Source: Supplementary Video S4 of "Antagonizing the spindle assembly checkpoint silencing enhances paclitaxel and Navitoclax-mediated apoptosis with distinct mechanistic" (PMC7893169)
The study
The authors use siRNA against p31comet, a Mad2-binding protein that helps switch off the spindle assembly checkpoint, in NCI-H460 human non-small cell lung cancer cells. They combine it with paclitaxel, a microtubule drug, or Navitoclax, an inhibitor of Bcl-2 family proteins, and follow single cells through mitosis and afterwards.

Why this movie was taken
It is the example of the combined treatment, p31comet siRNA plus 10 nM paclitaxel. Companion movies show control siRNA, paclitaxel alone and p31comet siRNA alone. It is a single-panel greyscale transmitted-light movie (differential interference contrast, 63× objective) with no fluorescent marker; mitosis and cell fate were judged from cell shape. Images were taken every 10 min at 37 °C for up to 72 h; this clip has 34 frames, so about 5.5 h if no frames were skipped. No clock or scale bar is seen in the first and last frames, and where the clip starts within the recording is not stated.

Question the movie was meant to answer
How does a cell given both treatments behave in mitosis, how long does it stay there, and what becomes of it?

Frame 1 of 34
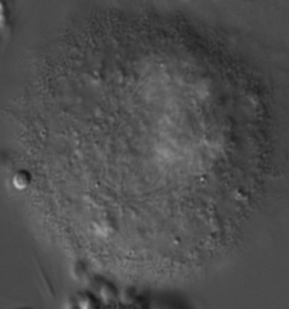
This lung cancer cell appears to be already in mitosis, probably prometaphase. I can find no clear nuclear boundary or nucleoli, and fine fibres fan out from an off-centre focus, as microtubule bundles do from a spindle pole. The cell is still broad and flat, and its granules are spread through the centre as well as the edge, so no spindle has yet cleared an organelle-free zone that I can see. I cannot resolve a metaphase plate or count the poles, and without a chromatin marker the stage remains tentative.

Normally, kinetochores lacking proper microtubule attachment catalyse the conversion of Mad2 to its closed form, which joins the mitotic checkpoint complex and inhibits APC/C-Cdc20. Once chromosomes are attached, p31comet, working with the ATPase TRIP13, helps dismantle that complex (PMC5717197), so cyclin B and securin are destroyed and the cell divides.

The treatment disturbs both sides of this circuit. Paclitaxel stabilises microtubules and, at 10 nM, makes multipolar spindles in other cancer cells, where low doses need not cause a lasting arrest (PMC10602348); depleting p31comet should make any checkpoint signal harder to silence. The question is whether this cell divides, slips out undivided or dies in mitosis. For now it is intact, with no widespread blebbing; the rounded bodies beside it may be remnants of another cell.

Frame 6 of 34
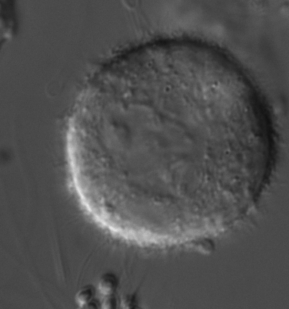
The cell is completing most of its mitotic rounding, which supports early mitosis at the start of the clip. Over about 50 minutes its broad outline draws in to a smaller, near-circular profile with a steep rim, most of the change coming in the first 30 minutes. In other cells, rounding combines loss of focal adhesions with RhoA-driven actomyosin tension and osmotic pressure. Here the thin fibres left on the substrate look like retraction fibres, and the fringe of fine projections probably holds surplus membrane in short protrusions.

Inside, the chromosomes may align briefly. Between about 20 and 40 minutes a plate-like band crosses the centre, with fibres radiating from a focus to one side of it, as a spindle pole would lie beside a metaphase plate. By 50 minutes the band is gone and curved, uneven contours fill an organelle-poor central zone. The plate may have tilted out of view, or a spindle disturbed by paclitaxel may have failed to hold it; without a chromatin marker I cannot choose. The cell shows no furrow or widespread blebbing, so losing the band was not anaphase followed by division. It is too early to call this a checkpoint arrest.

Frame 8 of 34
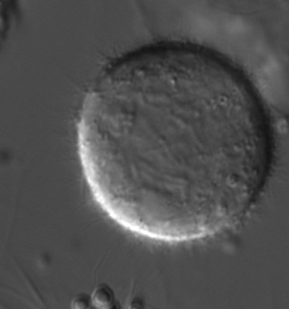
The cell stays in mitosis without dividing, and its chromosomes now appear unaligned about 70 minutes into the clip. Over these 20 minutes it tightens into a more even sphere, its profile shrinking by roughly 10%, so rounding is still finishing and cortical tension is probably still rising or sustained.

In the organelle-poor centre, short wavy threads now lie at several angles over a broad area. They are probably condensed chromosome arms, though bundled microtubules could look similar. A smooth zone persists between these threads and the nearby cortex, perhaps filled by spindle or aster microtubules that keep vesicles out. The plate-like band has not returned, and I see no separating chromosome masses.

Such scatter fits prometaphase under paclitaxel, where poorly attached kinetochores would keep producing checkpoint inhibitor. Low p31comet matters most once attachments are made and the signal must be switched off, so its contribution cannot be separated here. The intact, non-blebbing surface gives no sign of death.

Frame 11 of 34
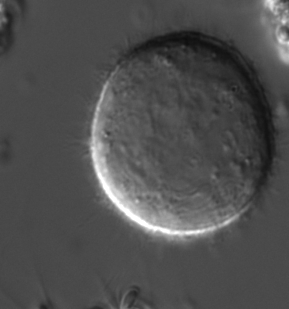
The cell remains in mitosis about 100 minutes into the clip, still round and undivided, which fits a checkpoint that has not been satisfied. Normal mitosis often takes only about an hour in human cell lines, so a delay is becoming plausible, although the time of mitotic entry is unknown.

Its interior is still being rearranged. The wavy threads fade from the centre within 10 to 20 minutes and no plate replaces them. Fine, roughly concentric arcs now lie beneath the cortex where the smooth zone was. In other mitotic cells, endoplasmic reticulum excluded from the spindle forms curved sheets there, so these arcs are probably membranes, though bundled microtubules or a shifted focal plane could contribute. This weakens my earlier reading of the threads as chromosome arms; some may have been membranes too.

The cell becomes slightly oval, but no furrow or separating chromosome masses appear, so this is not evidence of anaphase. Its surface remains smooth apart from fine projections, without death blebs.

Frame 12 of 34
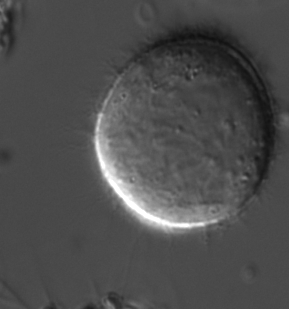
The cell stays arrested-looking in mitosis about 110 minutes into the clip, and its slight elongation has reversed. Its profile is again nearly circular and somewhat smaller, which argues further against anaphase elongation. The cortex is probably still under mitotic tension, and fine retraction fibres still tether the cell to the substrate.

Inside, the concentric arcs beneath the cortex are no longer distinct, while short, faint threads are again visible across the centre and vesicles have changed position. The earlier fading of threads and appearance of arcs therefore should not be read as a lasting reorganisation. Cytoplasmic flow, slow turning of the spindle, or a different optical section could each explain them, and the threads could be chromosome arms, microtubule bundles or membranes.

The cell shows no stable plate, separating chromosome masses or furrow, consistent with a checkpoint still active under paclitaxel. It also shows no death blebs, so its fate remains open.

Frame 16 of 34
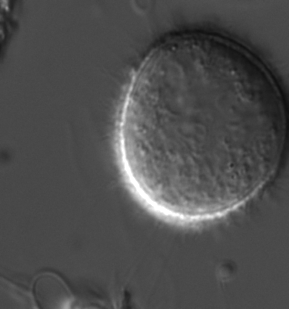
The cell is still held in mitosis about 150 minutes into the clip. That is at least two and a half hours if it was already mitotic at the start, so the delay is now more convincing and fits a sustained checkpoint, though this cell alone cannot separate the effect of paclitaxel from that of p31comet loss. Its outline becomes oval, round and oval again, without a furrow or separating chromosome masses, so these shape changes probably reflect shifting cortical tension on a weakly anchored cell, which also drifts sideways.

Inside, 20 to 30 minutes into this interval, a smooth central zone is bordered by peripheral vesicles, as expected where a spindle excludes organelles. By the latest time, coarse granular cytoplasm fills much of one half and reaches the centre. The spindle may have shifted or turned, letting organelles in, but a different optical section could also explain it. With no death blebs or collapse, I would not read this graininess as the onset of apoptosis.

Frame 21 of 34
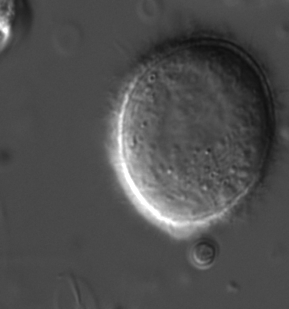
The cell is still held in mitosis about 200 minutes into the clip, so the arrest has now lasted at least 3.3 hours if it was mitotic at the start. It stays oval, with no furrow, respreading or separating chromosome masses, so it has neither divided nor slipped out.

From about 20 minutes into this interval, distinct vesicles gather mainly in one half while a smoother zone persists in the other. Because this asymmetry recurs, a spindle and chromosome mass sitting off-centre now seems more likely than a focal change alone, though no plate can be resolved. At the same moment fine concentric arcs reappear beneath one flank, then become indistinct. In other mitotic cells, endoplasmic reticulum packs densely outside a membrane-free spindle zone (PMC9066052), so the return of the arcs makes layered membranes a better, still unproven, reading.

At the vesicle-rich end, a small membrane cap swells outside the cortical rim, nearly subsides, then returns. It is probably a local bleb where the membrane lifts from a weaker patch of cortex, though a remaining adhesion could pull out a similar bulge. The rounded body nearby was not seen to pinch off and is probably debris. One small, reversible bulge on an otherwise intact cell is not apoptosis.

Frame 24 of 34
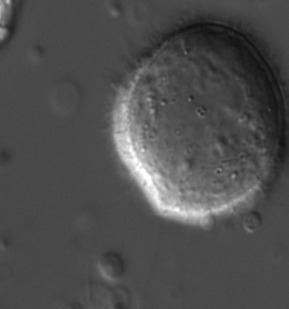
The cell remains undivided about 230 minutes into the clip, at least 3.8 hours in mitosis if it began there, but its cortex no longer looks evenly tense. The earlier membrane cap flattens within 10 minutes and a small knob replaces it. Over the following 20 minutes the pale margin along one flank broadens, and in the last 10 minutes that flank straightens and meets the base at a corner, where the rim loses its sharp edge.

Local cortical weakening, with membrane lifting away, could produce this, as could a remaining or renewed adhesion pulling the margin outward. The second could be an early step of respreading during slippage, but one angular outline cannot establish that, and most of the cell is still rounded.

Vesicles now lie in the centre as well as at the edges, which weakens my reading of a stable, off-centre spindle. I see no furrow, separating chromosome masses, clear nuclei or widespread blebbing, so the cell's fate remains open.

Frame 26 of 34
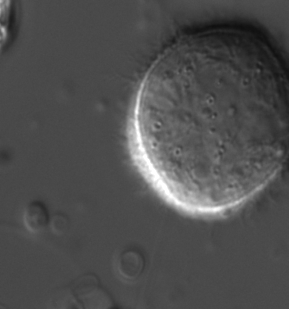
The cell restores its rounded mitotic cortex about 250 minutes into the clip, so the angular flank was temporary and is now poor evidence for slippage. The corner persists for the first 10 minutes, then smooths into a curve with a sharp rim, and the small knob beside it is no longer distinct. Actomyosin tension has probably pulled the weak region back in, or a local adhesion has let go; the cell's sideways shift over the same 10 minutes would fit release. The opposite margin now looks flatter, so tension may still be uneven around the cell.

Vesicles first surround a smooth centre, as an organelle-excluding spindle would produce, then lie scattered across it. Cytoplasmic movement, spindle turning or a changed optical section could explain this.

If mitotic from the start, the cell has been held for at least 4.2 hours. I see no furrow, separating chromosome masses, re-formed nuclei or death blebs.

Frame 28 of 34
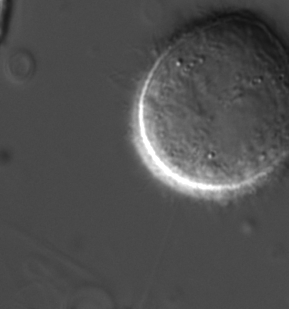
The cell is still held in mitosis about 270 minutes into the clip, at least 4.5 hours if it began there, and its cortex again deforms locally and recovers. In the first 10 minutes the base sharpens to a corner with a small knob beside it; in the next 10 it returns to an even curve with a sharp rim. This recurrence makes the complete adhesion release I considered earlier less likely. A retained retraction fibre could intermittently pull there, and a thin fibre does run across the substrate roughly in line with the corner, but a weak patch of cortex remains possible. The quick recovery implies that actomyosin tension is still strong, and it argues against respreading.

Inside, the scattered central vesicles give way to a smooth, off-centre zone with granular cytoplasm around it, probably the spindle region seen again after turning or a focal change. The cell shows no plate, furrow, re-formed nuclei or widespread blebbing.

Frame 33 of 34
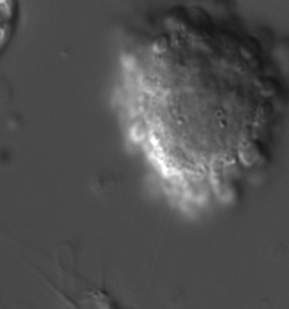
The cell is dying, apparently by apoptosis and straight from mitosis, with no division or respreading first. It keeps a smooth, taut cortex until about 290 minutes. By 300 minutes it is oval, large vesicles lie across its centre and one flank has roughened with small bulges. Within the next 10 minutes the sharp rim breaks into many small blebs, and by 320 minutes larger blebs surround a narrower, irregular granular body.

In other cells arrested by paclitaxel, Mcl-1 is gradually lost (PMC4868679) and Cdk1 phosphorylation weakens Bcl-2 and Bcl-xL, until mitochondria become permeable and caspases switch on abruptly. Caspase-cleaved ROCK1 then drives actomyosin contraction that forces out blebs. That would probably explain a long quiet arrest ending so fast. The many small blebs arising all around before any large swelling favour apoptosis over primary necrosis, and the lack of a furrow argues against cytokinesis. The granular body narrows while the outline including blebs widens, so contents are being displaced into blebs, and loss of cell volume cannot be claimed.

Death therefore follows roughly five hours of mitosis, as a minimum if it began there. Without a chromatin marker, very late slippage cannot be fully excluded, nor can this cell separate p31comet loss from paclitaxel.

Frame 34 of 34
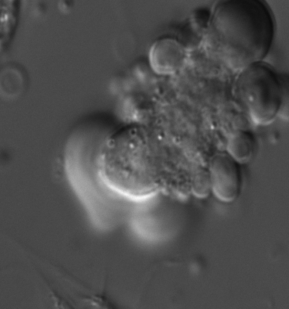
The dying cell moves from active blebbing into late apoptotic break-up, about 330 minutes into the clip. Within 10 minutes its many small blebs give way to fewer, much larger, smooth-walled balloons around a ragged granular body, and the outline including balloons becomes roughly a fifth larger in the part of the cell in view. Most balloons look nearly free of organelles, as when fluid cytosol pushes out membrane no longer backed by cortex, while one broad lobe carries granules and vesicles with it. Ordinary blebs rebuild actin and retract; these have probably lost that capacity, through falling ATP or a dismantled cortex.

Ballooning can also mark secondary necrosis, when water enters through a leaking membrane; in other apoptotic cells caspase-3 can trigger this by cutting gasdermin E (PMC5216131). A larger outline alone does not show swelling, because flattened or spread balloons would also enlarge it. Without a permeability dye I cannot tell whether the membrane has failed, and the lobes still seem attached rather than released as apoptotic bodies.

This doubly treated cell therefore stays in mitosis for about five hours at least, then dies without visible division or slippage.

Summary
In mitosis, kinetochores without proper microtubule attachment generate the checkpoint complex that blocks APC/C-Cdc20. p31comet and TRIP13 help dismantle it once attachments form. Paclitaxel probably keeps the signal on here, and low p31comet should make it harder to switch off.

The cell starts broad and flat, with no clear nucleus and fibres converging on a probable spindle pole. It rounds up mostly within 30 minutes and is near-circular by 50, so mitotic entry was probably shortly before the clip. Between about 20 and 40 minutes a plate-like band crosses its centre, perhaps brief chromosome alignment, and is then lost. From 50 to about 290 minutes the cell stays rounded or oval, with no stable plate, separating chromosome masses or furrow. Vesicles are repeatedly excluded from and readmitted to its centre, and its cortex deforms locally and recovers between about 170 and 270 minutes.

At 300 minutes one flank roughens. By 310 small blebs break up the rim, by 320 the granular body has narrowed among larger blebs, and by 330 large balloons surround a ragged remnant. The cell probably died by apoptosis from mitosis.

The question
The movie answers partly. This doubly treated cell rounds up, fails to divide, stays in mitosis for about five hours and dies there. Frames 1 to 6 show rounding, frames 6 to 30 the undivided state, and frames 31 to 34 death. The fate is clear by shape: blebbing begins without prior respreading or cytokinesis. The duration is a minimum, because nuclear envelope breakdown was not seen, though early rounding suggests little was missed. Very late slippage cannot be fully excluded without a chromatin marker. In the companion clips, the cell labelled paclitaxel alone also starts flat, shows a plate by 40 minutes and has divided by 90; the cell labelled p31comet siRNA alone shows a plate at 30 minutes and is two cells at 40, though its clip may begin later in mitosis. The combined cell outlasts both, which fits a stronger arrest, but one cell per treatment cannot establish that p31comet loss is the cause.

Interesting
First, the cortex forms caps, knobs and corners at the same end, then recovers (frames 18 to 28), half an hour or more before death. A weak cortical patch or a retained adhesion could cause this; I am moderately sure it is local, but not that it predicts death. Actin, myosin and paxillin reporters, with laser cutting of retraction fibres, would separate these.

Second, concentric arcs appear beneath the cortex (frame 11), are indistinct 10 minutes later and return beneath another flank (frame 18). They may be endoplasmic reticulum sheets around the spindle, or microtubule bundles; confidence is low to moderate because focus may have shifted, though recurrence favours a real structure. An ER marker, a tubulin dye and z-stacks would test this.

Third, most terminal balloons look nearly empty, while one lobe holds granules and vesicles (frame 34). Membrane lacking cortex may fill with cytosol, perhaps as apoptosis gives way to secondary necrosis. I am fairly sure of the difference, less of its cause. A caspase-3/7 reporter, annexin V and propidium iodide would time these steps, and a caspase inhibitor would test their dependence.

